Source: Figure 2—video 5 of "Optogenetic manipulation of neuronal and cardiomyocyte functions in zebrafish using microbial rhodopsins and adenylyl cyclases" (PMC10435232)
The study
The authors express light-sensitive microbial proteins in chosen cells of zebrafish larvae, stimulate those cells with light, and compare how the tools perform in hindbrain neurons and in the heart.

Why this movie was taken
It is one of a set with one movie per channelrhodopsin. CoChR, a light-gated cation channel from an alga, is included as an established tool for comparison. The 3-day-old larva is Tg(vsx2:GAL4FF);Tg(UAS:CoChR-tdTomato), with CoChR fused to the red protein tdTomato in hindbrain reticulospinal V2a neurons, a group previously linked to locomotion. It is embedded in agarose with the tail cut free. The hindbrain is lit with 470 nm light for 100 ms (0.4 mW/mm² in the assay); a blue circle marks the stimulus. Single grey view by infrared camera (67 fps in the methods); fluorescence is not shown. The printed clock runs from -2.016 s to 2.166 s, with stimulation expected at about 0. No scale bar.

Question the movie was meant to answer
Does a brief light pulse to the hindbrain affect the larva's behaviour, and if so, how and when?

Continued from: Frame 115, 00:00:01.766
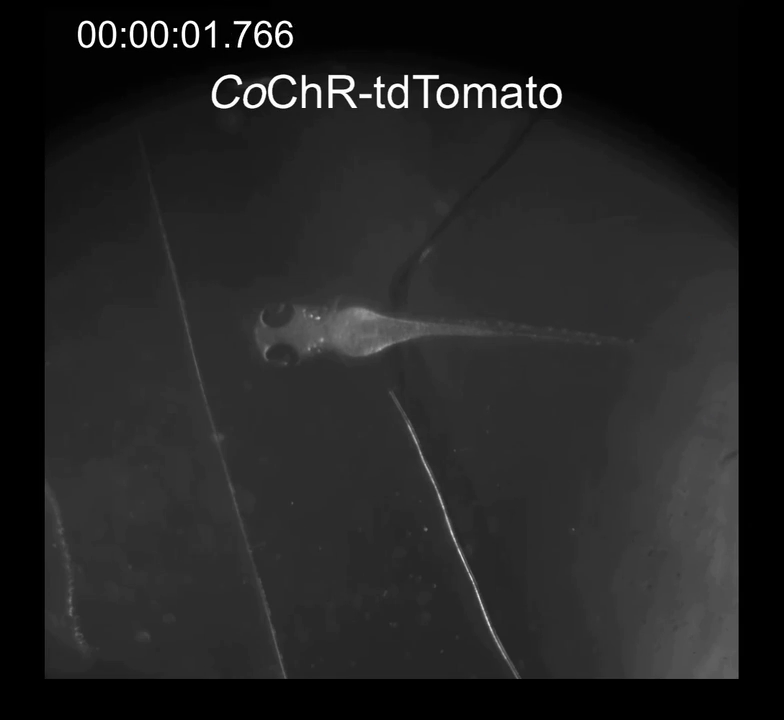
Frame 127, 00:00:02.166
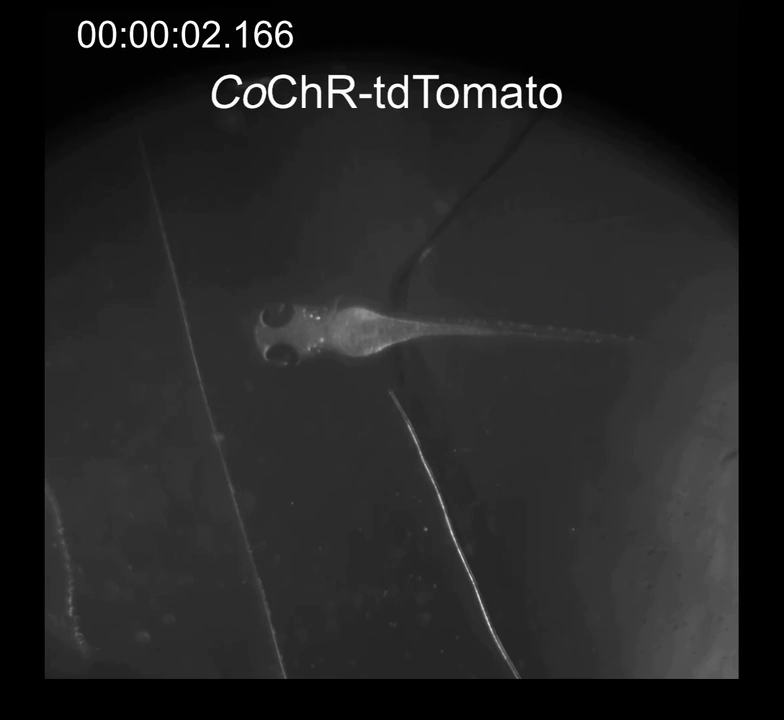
The larva's swimming circuit stays quiet over these 400 ms. The tail shows no bend or beat, and its tip creeps only very slightly further toward the midline, by well under 1% of body length. This barely perceptible drift continues the slow recovery described before; it still cannot separate viscoelastic tissue from weak, fading motor neuron firing, but any remaining motor drive must be very small.

The muscles have thus been quiet for well over a second since the bout, so nothing left in the circuit restarted swimming. Taken together, a 100 ms pulse was followed within about 33 ms by vigorous alternating bends, which outlasted the light by roughly 0.2 s and then stopped. The quiet before the pulse and the short latency make direct V2a activation the likely cause. In other work with a related channelrhodopsin in the same neurons, the same pulse moved larvae in about 74% of trials and non-expressing siblings in about 9% (PMC10435233). One trial without such a sibling cannot prove the cause here, or show how reliably CoChR evokes the response.

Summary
Hindbrain V2a neurons excite spinal circuits, which drive the trunk muscles and normally make the two sides alternate. The larva's tail was straight and still in every image from -2.016 s to 0. When the light came on, CoChR probably depolarised the V2a neurons, and by 33 ms muscle on one side had bent the free tail strongly. The tail bent the opposite way at 66 ms, was back toward the first side by 133 ms and had crossed again by 166 ms, so the output alternated. The last bend spread along the tail at 200 ms, and at 233 ms, when the light should have been off for about 130 ms, the tail folded into a tight loop. By 266 ms the fold had opened into an arc, which was shallower by 366 ms. It then eased back ever more slowly without a new stroke. At 2.166 s the tail was nearly straight, and the recording continues quietly to 4.033 s. The circuit thus gave one brief bout, then quiet.

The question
Yes, in this trial: a 100 ms pulse to the hindbrain was followed by a vigorous bout of tail bending. The tail was still straight at 0 and strongly bent in the next image, so the latency was at most about 33 ms by the printed clock, or about 40 ms allowing for repeated images. Alternating bends at 33, 66, 133 and 166 ms show a left-right rhythm, and frames from 200 to 266 ms show that it outlasted the light. Active bending had probably ended by about 0.3 s. The movie answers what happened and when clearly, but the cause only partly. The quiet baseline and short delay favour direct V2a activation: in other work, visually driven swims began after about 316 ms on average (PMC7170653), and non-expressing siblings given the same hindbrain pulse moved in only about 9% of trials (PMC10435233). One trial without its own opsin-negative sibling still cannot exclude other light sensing or a coincident bout.

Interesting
The strongest fold came after the light, at 233 ms, and even the earlier bends were steep just behind the trunk. In the study's CrChR2 movie, with the same pulse, the bends were shallower, lay mostly in the middle and far tail, and continued to about 1.1 s. This larva's output may therefore be closer to struggling or coiling than to gentle swimming, perhaps because V2a drive was strong or the held trunk sent sensory feedback. I am sure of the fold and unsure of its cause, and this compares one larva with one. Paralysing the muscle and recording motor nerves would remove movement feedback, and weaker light would test drive.

Motor output outlasted the pulse by roughly 0.2 s. In larval motor neurons CoChR current decays with a time constant of roughly 12-20 ms (PMC7170653), so leftover current is an unlikely explanation if V2a neurons behave alike, and activity kept up by hindbrain or spinal circuits is likelier. I am confident of the persistence only. Recording V2a neurons during and after light, or silencing them with an inhibitory opsin just after the pulse, would test this.

The tail took seconds to straighten: its far end was still about 4% of body length from rest at 2.166 s and about 3% at 4.033 s. This could be viscoelastic tissue or weak one-sided motor firing; I cannot choose. Motor nerve recordings would detect firing, and bending and releasing the tail of an anaesthetised larva would measure passive recoil.

